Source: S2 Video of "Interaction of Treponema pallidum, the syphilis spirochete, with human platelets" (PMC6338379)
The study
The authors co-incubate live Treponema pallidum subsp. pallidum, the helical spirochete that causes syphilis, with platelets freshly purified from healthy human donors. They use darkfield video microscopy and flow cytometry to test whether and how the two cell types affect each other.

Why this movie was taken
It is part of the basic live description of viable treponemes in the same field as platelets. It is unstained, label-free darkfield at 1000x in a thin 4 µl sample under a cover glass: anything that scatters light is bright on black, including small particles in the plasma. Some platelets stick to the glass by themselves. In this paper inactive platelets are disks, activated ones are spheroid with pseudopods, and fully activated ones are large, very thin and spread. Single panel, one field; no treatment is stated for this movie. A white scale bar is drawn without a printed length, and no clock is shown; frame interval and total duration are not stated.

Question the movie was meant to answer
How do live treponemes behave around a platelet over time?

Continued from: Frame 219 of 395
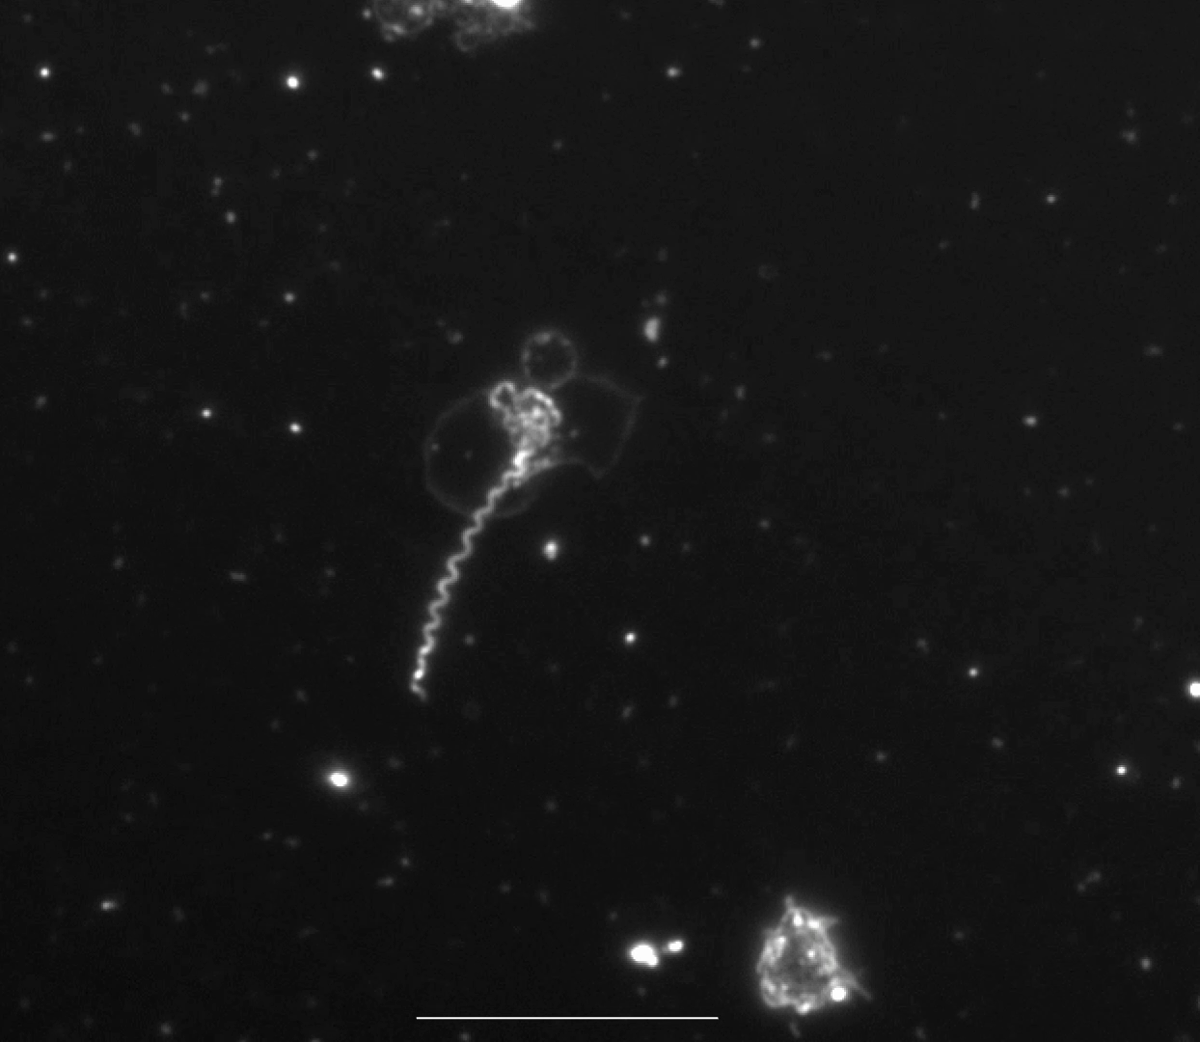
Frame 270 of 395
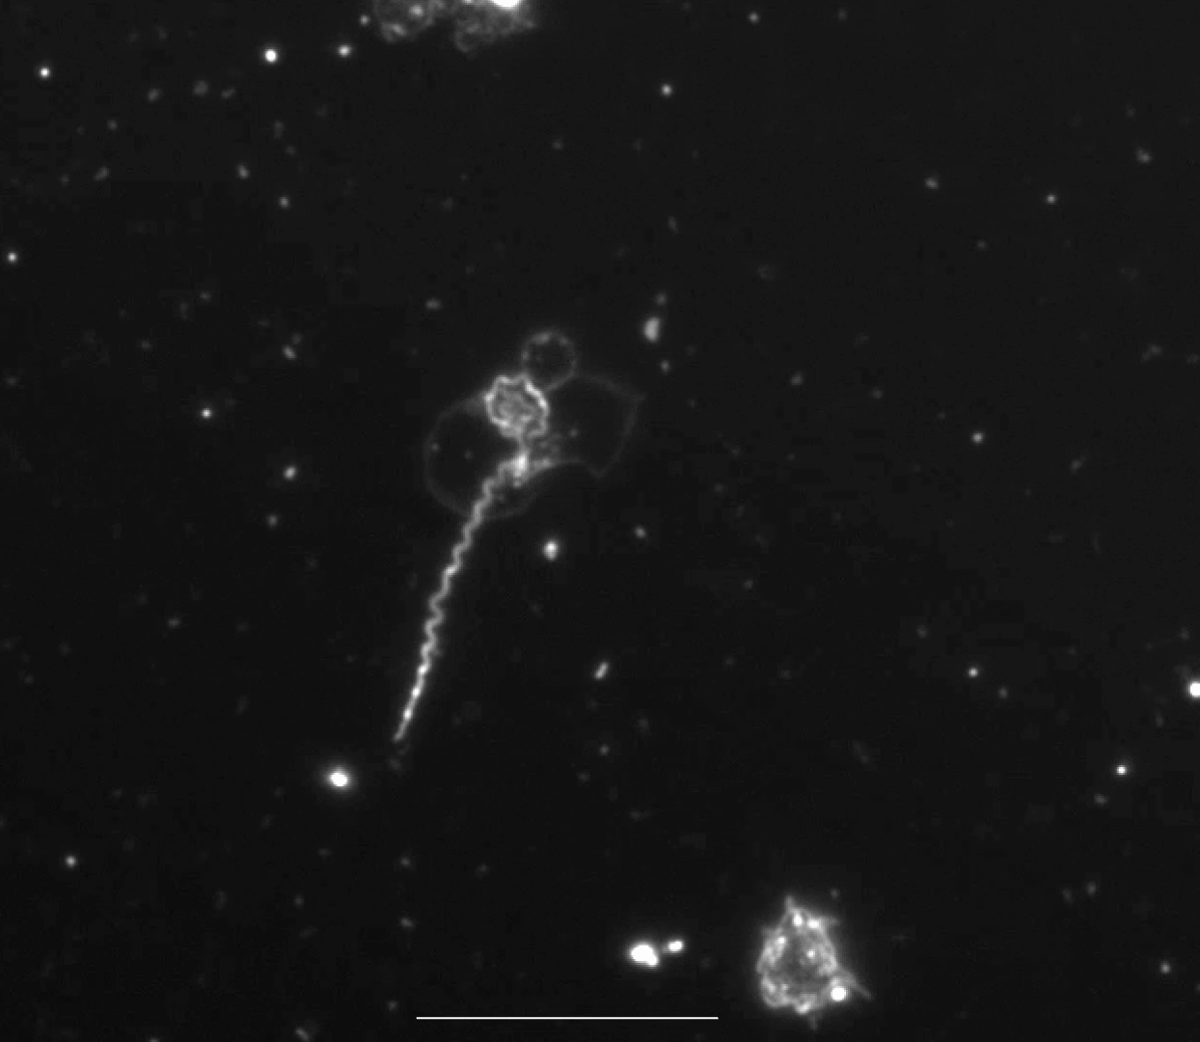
The outstretched treponeme brings almost its whole length out beyond the platelet's centre, while the tangle it leaves behind rounds up into a coil. Its arm gains roughly a sixth of its reach, mostly by frame 236, nearly stalls through about frame 261, then extends again. The stall runs through many distinct images in which the arm still flexes, so the cell itself probably slowed, perhaps against a contact at its rear. By frame 270 the arm alone is as long as both arms and the gap between them were from frame 97 to 179, so little of this cell should remain hidden.

The small ring merges with the knot by frame 236, and the tangle becomes a round coil beside the rounded compartment. At about frames 257–258 a short wavy end pokes out of the coil toward that compartment. Such an end is too far from the arm to belong to a body of that length, so the coil is more likely a second treponeme with its own end. A narrow neck runs from the coil to the arm's exit by frame 270; it could be part of either cell.

The arm kinks midway at frame 261, then recovers its smoother course and waves, showing that it stays flexible. It remains held near the grainy centre, and the platelet's lamella shows no response.

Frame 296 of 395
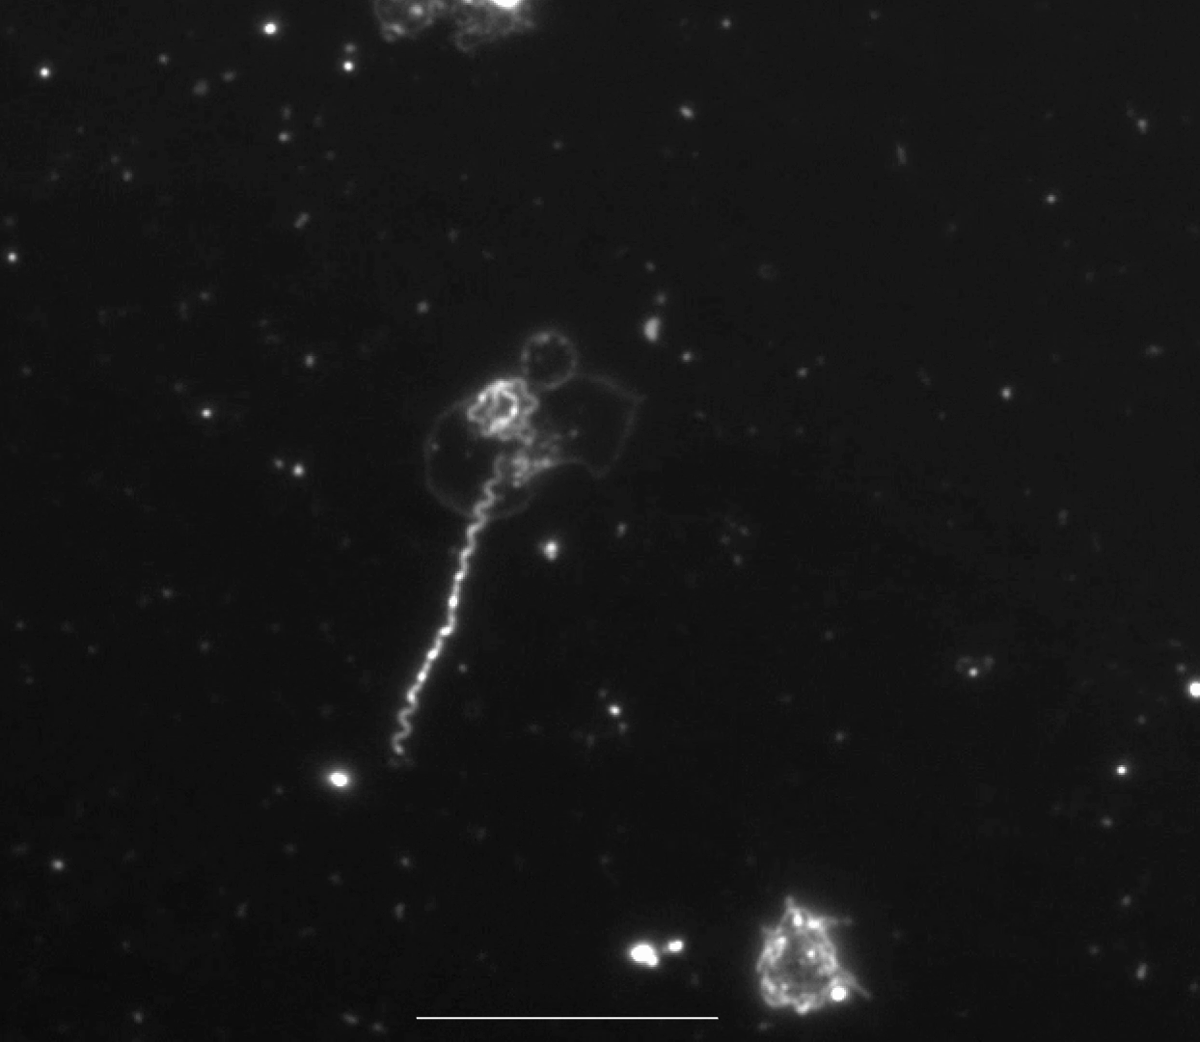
The outstretched treponeme slips its inner end out of the platelet's grainy centre, so it now looks like a complete cell beside a coiled one. Its reach hardly changes through frame 292 and equals the length measured earlier while both its ends were visible. The bright exit spot then fades by frame 294, and by 296 the arm's base is an openly wavy end beside the granules, with a dark gap between it and the coil. The exit was therefore a temporary contact. Two treponemes are now the best reading, unless a linking stretch lies out of focus.

The coiled cell stays active where it is: its coil opens to show an inner turn by about frames 283–287, then tightens again and sits slightly farther from the rounded compartment. The neck that ran from it to the exit also disappears, so that contact has broken or moved out of focus.

The outstretched body bends midway at frame 283, nearly straightens by 292 and bends again, while its tip changes from beaded to wavy, as expected from continuing periplasmic flagellar torque. The platelet's lamella does not respond.

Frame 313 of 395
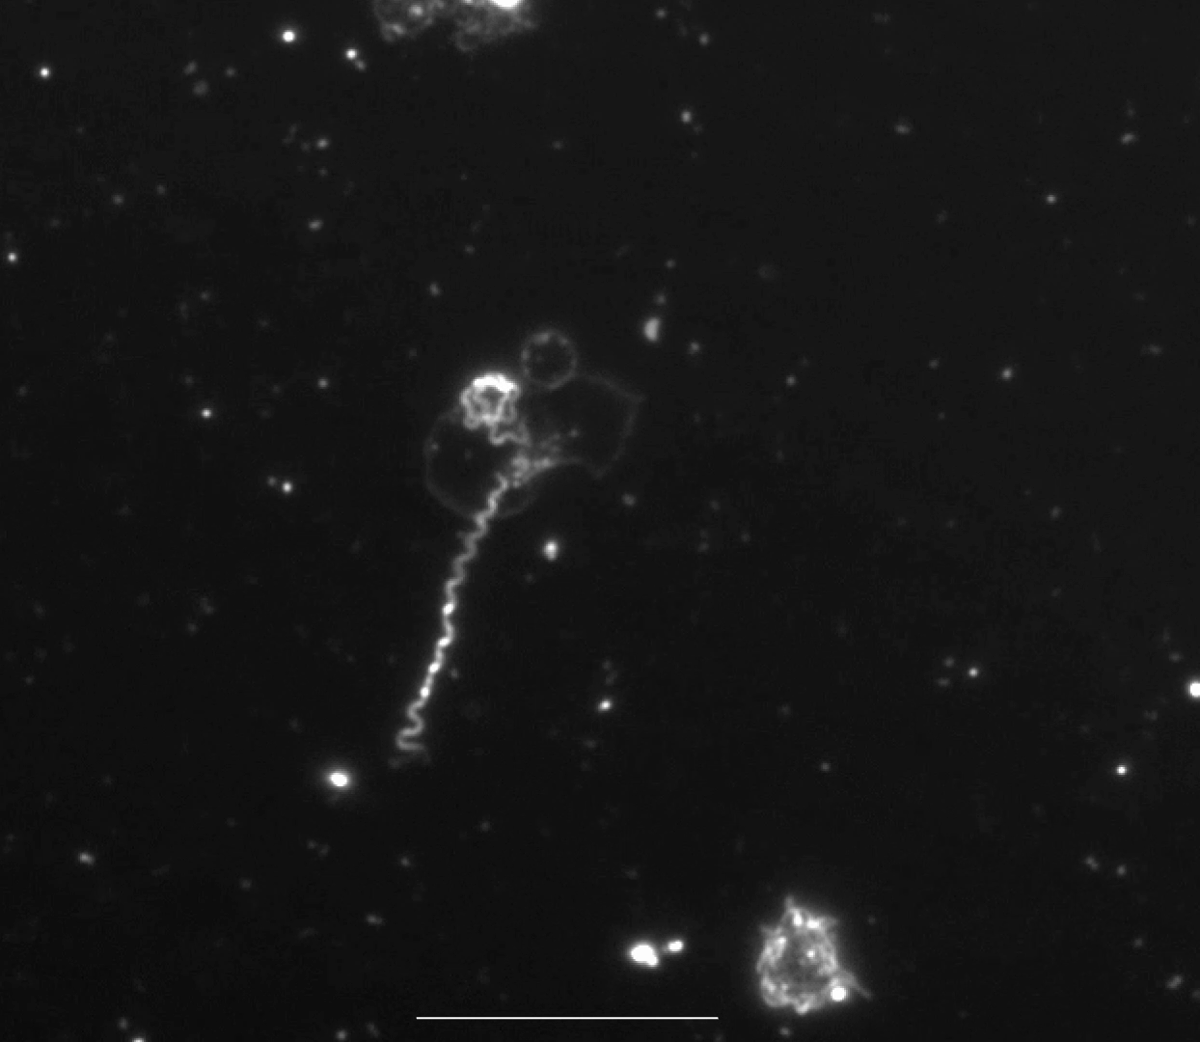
The two treponemes now show separate ends over the platelet. The outstretched cell's inner end is free beside the granules at frames 299–302, hooks toward them at 305–309 and straightens again by 313, having moved outward by about a twentieth of the body's length. Its tip hardly advances over the same frames and deepens its waves, so the cell becomes about 6% shorter end to end. The rear is probably pushing up behind a front that has stalled, and the tip bunches into taller waves. The open waves that replace beads along the inner stretch, and the midway bend that straightens, returns and eases, fit continued rolling under periplasmic flagellar torque.

The coiled cell also changes. It loosens into open lobes through frame 302, then a wavy neck lengthens from its edge toward the grainy centre from about 305, and by 313 a smaller, rounder coil lies at one end of it. The neck stops among the granules, with a dark gap between it and the outstretched cell, so it is more likely this cell's own end than a link between the two, although the granules could hide a join. The coil remains over the platelet, probably held by adhesion or friction, and the lamella shows no response.

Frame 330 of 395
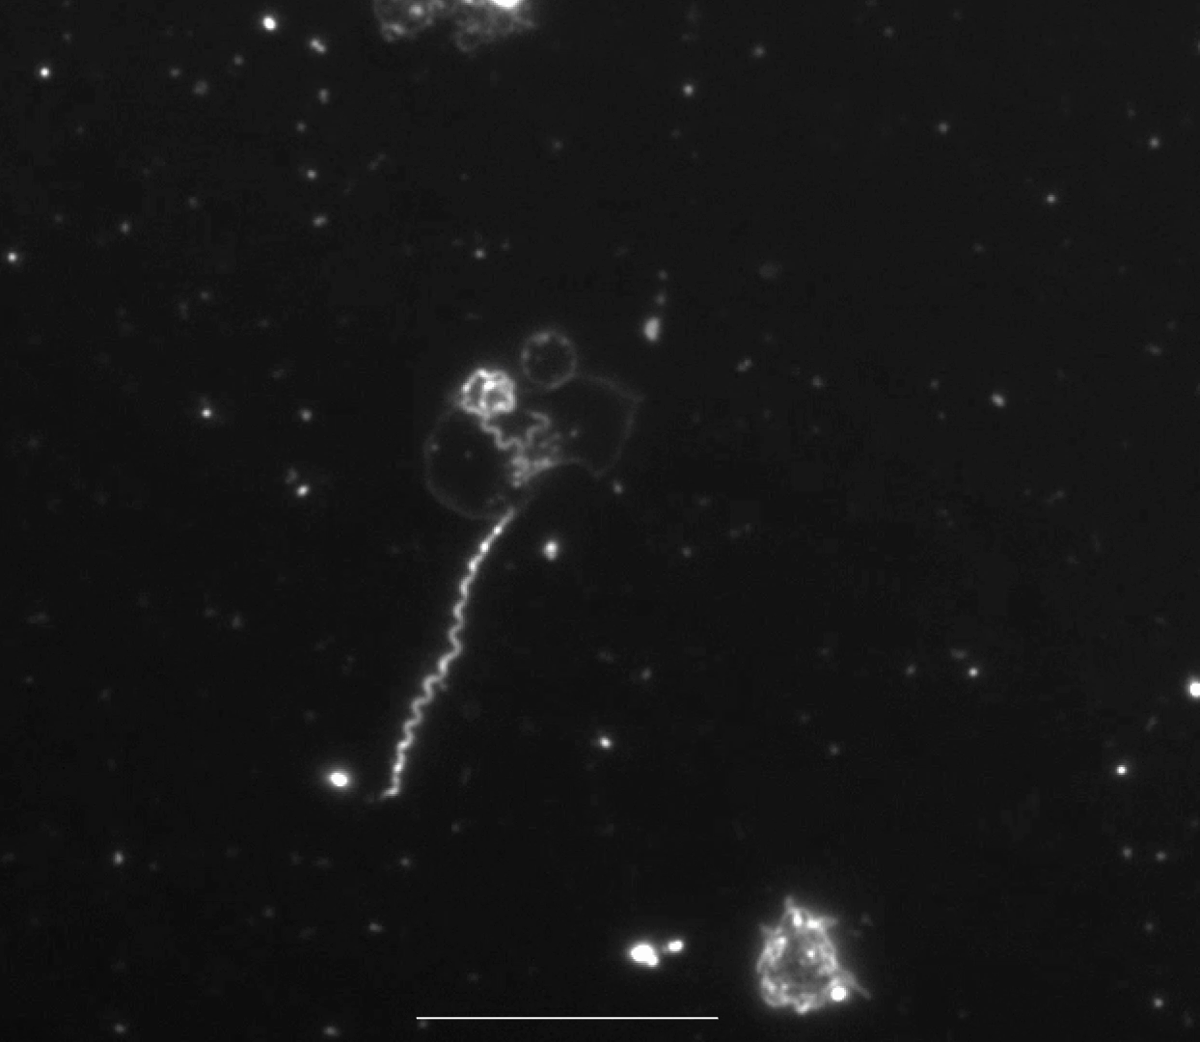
The outstretched treponeme is now pulling away from the platelet's centre. Its inner end withdraws from the granules and comes to lie near the lamella's margin by frame 330, leaving a clear dark gap, while its tip moves outward. The tip's deep waves open out by frame 319, and this straightening alone carries the tip forward; the body then advances as its inner stretch turns beaded and bends.

With both ends moving the same way and visible length changing little, the whole body is probably translating under periplasmic flagellar torque as its last contact slips. The widening gap strengthens the case for two treponemes, unless a linking stretch lies out of focus.

The coiled cell stays over the platelet. Its neck remains wavy, and from about frame 316 another wavy stretch turns up beside the granules, perhaps that cell's folded-back end. The lamella is not dragged along, so this departure meets little visible resistance.

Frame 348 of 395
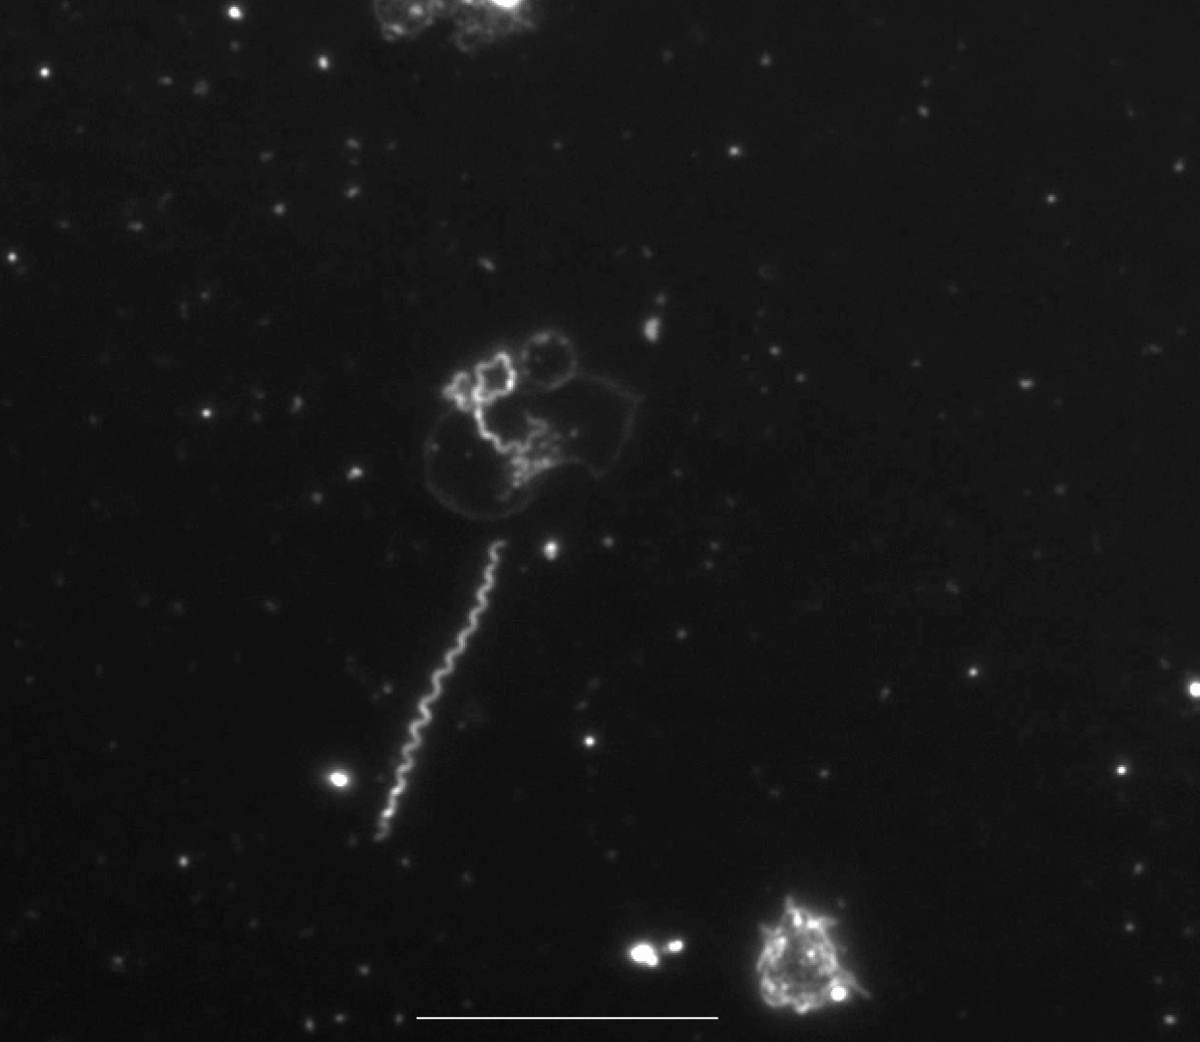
The outstretched treponeme has now left the platelet, so its hold was reversible. Its inner end still reaches the lamella's margin at frame 336, hangs just outside it by 339, and is clear by 342 with a dark gap behind; by 348 both ends have moved farther out together. Frames 342–347 repeat one image, so no pause can be read there. With both ends visible, its length is steady and within about 3% of the arm-to-arm span measured while it crossed the platelet (frames 97–179). This makes it very likely the same treponeme that slid through from the opposite side, and the coil did not have to supply its growth in reach.

Once free, the bent body straightens and open waves spread along most of it, probably because periplasmic flagellar torque no longer works against a held end.

The second treponeme stays behind and remains active: its coil opens into two lobes, one over the lamella's edge, while its neck straightens and then bows. The platelet keeps an intact margin where the first cell departed, with no visible tether or retraction.

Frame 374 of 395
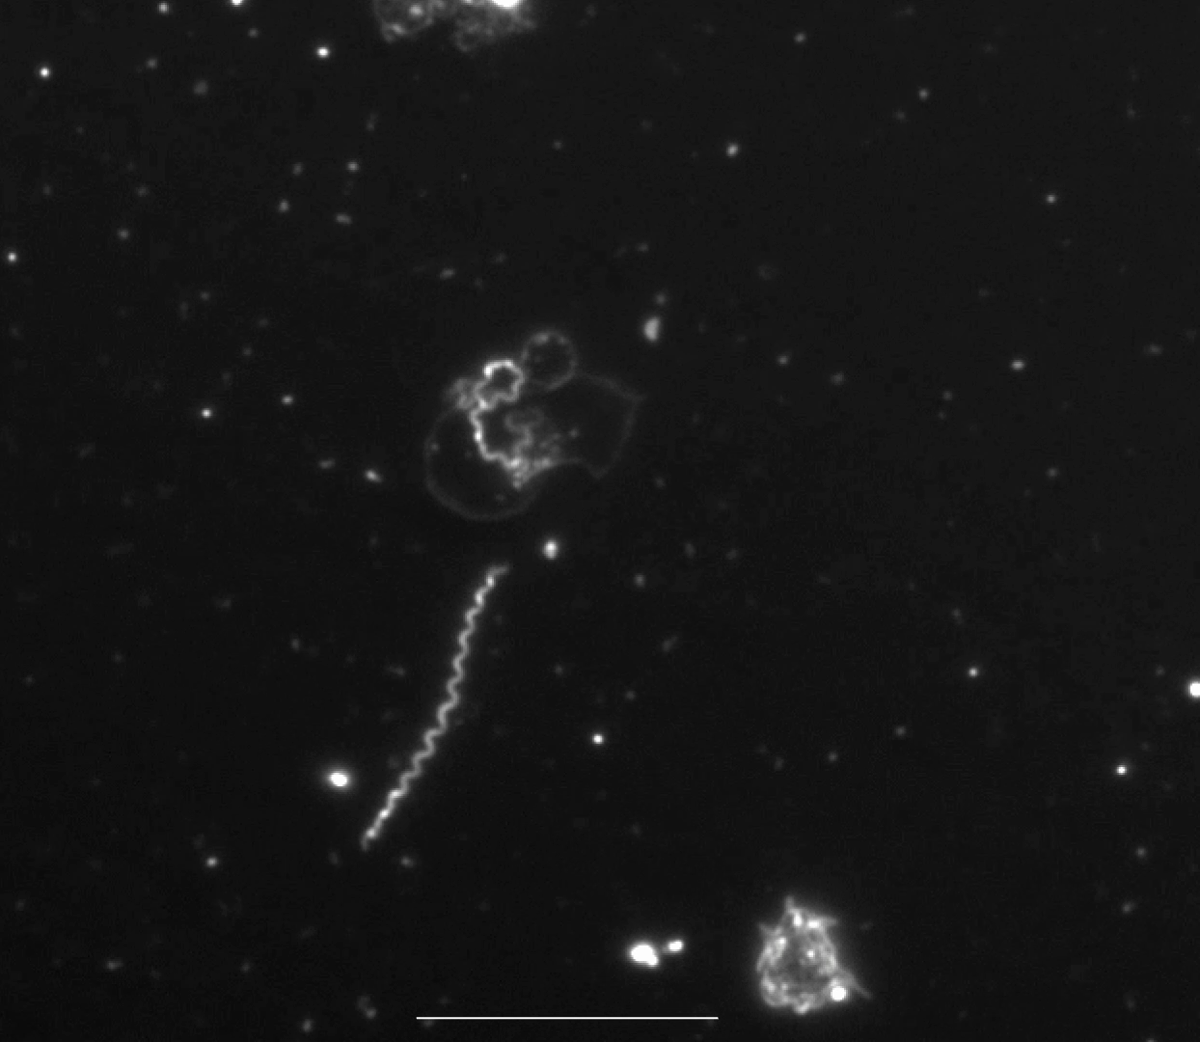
The departed treponeme is still flexing and has moved a little farther from the platelet. By frame 374 it has advanced along its own axis by about a twentieth of its length, while its far end also swings sideways. Its body bends into a shallow S, the ends hook, and beaded stretches spread from the near end by frames 363–366 before waves reopen there. This fits a flat-wave body rolling under periplasmic flagellar torque. The small plasma particles show no net drift in the cell's direction, so its slow progress is probably its own swimming.

The apparent stillness from frame 348 to about 360 is a recording hold, because even the small plasma particles stop jostling.

The second treponeme stays held but active. Its coil rounds up, its neck bends toward the granules, and a wavy curl stands out beside them from frame 361, then fades and rounds by 374. This is probably its folded-back end shifting in focus. The platelet's lamella still shows no response.

